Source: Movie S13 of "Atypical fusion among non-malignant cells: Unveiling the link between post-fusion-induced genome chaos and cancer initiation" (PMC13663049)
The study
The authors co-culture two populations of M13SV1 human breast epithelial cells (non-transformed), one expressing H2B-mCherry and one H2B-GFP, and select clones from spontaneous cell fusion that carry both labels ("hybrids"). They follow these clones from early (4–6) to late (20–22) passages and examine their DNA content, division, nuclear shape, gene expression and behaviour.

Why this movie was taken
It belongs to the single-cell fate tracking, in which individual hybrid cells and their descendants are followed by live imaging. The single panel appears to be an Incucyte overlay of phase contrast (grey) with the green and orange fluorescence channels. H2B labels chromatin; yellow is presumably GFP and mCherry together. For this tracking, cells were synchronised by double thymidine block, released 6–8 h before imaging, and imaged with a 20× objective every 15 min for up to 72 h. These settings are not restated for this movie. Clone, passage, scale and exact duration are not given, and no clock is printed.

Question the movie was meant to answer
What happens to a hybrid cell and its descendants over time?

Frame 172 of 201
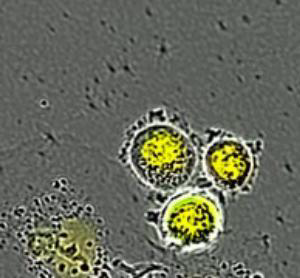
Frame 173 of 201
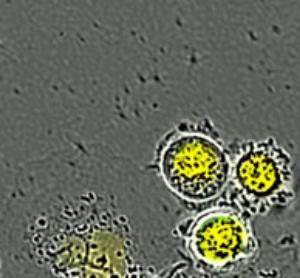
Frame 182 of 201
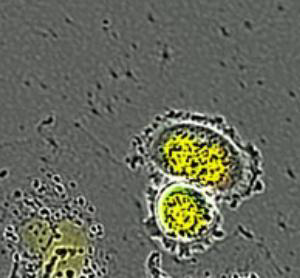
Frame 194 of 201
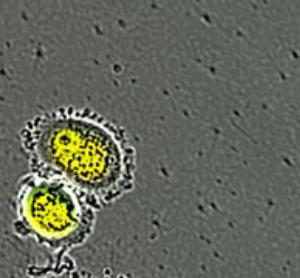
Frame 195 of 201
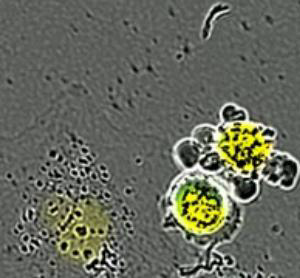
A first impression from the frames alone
Sister cells rejoin into one body about 23 h after cleaving. Frames show two separately rimmed daughters through 173. By about 175 the gap has closed, and by 178 one smooth oval rim encloses both nuclei; this lasts to 194 with no gap reopening. At the assumed 15 min interval the joining takes about 30 min. Established knowledge: furrow regression normally happens minutes to a few hours after ingression, so a day-long delay would be unusual. Inference: either true sister re-fusion or very late regression along a persistent midbody or chromatin bridge. Entosis-like engulfment, known in breast epithelial cells, or tight overlap could look the same. The listed Movie S4 caption says fusion during mitosis, but the joining seen here is between interphase-like cells.

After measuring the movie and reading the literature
Two daughter cells rejoin a day after dividing
In one recorded pair, two daughters of a hybrid breast cell come together within about half an hour, roughly a day after dividing, into what looks like a single cell with both nuclei; the paper also uploaded this same recording as Movie S4 and calls it daughter-cell fusion.

No membrane, cytoplasmic or midbody marker was imaged, so fusion itself is untested. The single check that could be run on the pixels also counsels caution: by the gap measure used here, these sisters read as joined in 16 of 29 tracked frames between 83 and 112, and they later came apart.

What is seen, in one pair of sisters: the mother cleaves at frames 80-81. After the early spell of contact the daughters are separate in every tracked frame from 113 to 173, 59 of 59. Then the nuclear distance falls from 66 to 27 px between frames 173 and 176. From 176 to 193 the pair is closed in 17 of 17 tracked frames, with one smooth rim and a single joint nuclear outline, while neither daughter closes its gap to the third cell in any of those 17 frames. This differs from the early contact, whose closures lasted at most 6 frames and whose outline was more indented, though the ranges overlap. Between 194 and 195 the whole body collapses together and the third cell survives.

I judge real cytoplasmic continuity about 60% likely and tight overlap about 30%. Published sisters have misled in just this way, and were exposed only when they rounded up separately at the next mitosis; here death came first. If the cells did join, retraction along a leftover bridge is slightly favoured over new membrane fusion, but no bridge is visible.

The source paper takes most of the novelty. All 201 frames of this Movie S13 file are identical to Movie S4, 'Two hybrid daughter cells fuse together during mitosis', and do not fit the S13 caption. The authors score refusion in Fig. 3, name it as a source of multinucleated cells and compare it with Hodgkin cells. Fig. 3 could not be opened. The nearest other paper opened, PMC4416800, shows Hodgkin sisters regressing along a bridge.

What is left is a correction and a timing from a single pair: the joining is between interphase-like cells, about 23 h after cleavage if frames are 15 min apart, of which about 15 h is clear separation. No similar delayed merger was seen in the 3 usable other movies, sampled only. Practically, S4 and S13 as uploaded are one event and must not be counted as two. A membrane marker with a photoconverted cytoplasmic protein in one sister would settle it.

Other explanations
1) Tight apposition or overlap with intact membranes, about 30%. For: these sisters read as joined in 16 of 29 frames of 83-112 and then separated; 0.8% of KMH2 Hodgkin mitoses gave sisters that only seemed to fuse and later rounded up separately; here the pair died about 20 frames after joining, so the later-mitosis test never happened. Against: unbroken closure, smoother outline, single rim, joint collapse. Joint death could also occur in two tightly bound cells. 2) Entosis-like engulfment, about 8%: compact epithelial cells, but no vacuole or crescent nucleus, and nuclei lie side by side. 3) Fusion during mitosis, as the Movie S4 caption says, about 2%: neither cell rounds or divides near frame 174. 4) Drift, focus or splice artefact, under 1%: pairs with C are unaffected in the same frames.

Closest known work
PMC13663049 (source, passages read): same recording, same event; no delay given, and 'during mitosis'. Nearest other paper opened: PMC4416800 (passages read): 3.2% of 250 KMH2 Hodgkin mitoses complete ingression, stay joined by a thin bridge and regress to binucleate, and 0.8% only appear to fuse; same kind of event, differs in cell type and in showing the bridge. PMC5432067 (passages read): says giant Hodgkin cells come from re-fusion of tethered sisters; its source, Rengstl 2013 (PMC3870723), is not in the open collection, so its delays were not checked. PMC6721694 (passages read): heat-stressed cancer cells; cites irradiated HeLa sisters drawn back together along a bridge (originals not opened). PMC11090133 (passages read): hepatocyte furrow regression within M phase. Left as new: only the roughly one-day delay and interphase appearance, in one pair.

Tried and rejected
Gap closure as proof of fusion: rejected, because the same measure reads closed in 16 of 29 earlier frames that reopened, and in 6 and 11 of 29 for the pairs with C. Drift or splicing as cause: rejected by pairs with C in 176-193. Inner rim after 176: none visible, but nuclear texture hides the junction, so weak. Bridge before 173: not resolvable in the blebby fringe. Orange rim on B as a mixing marker: not used; it may be channel offset (not measured) and H2B is nuclear. Movie S4 as a repeat: rejected, same file.

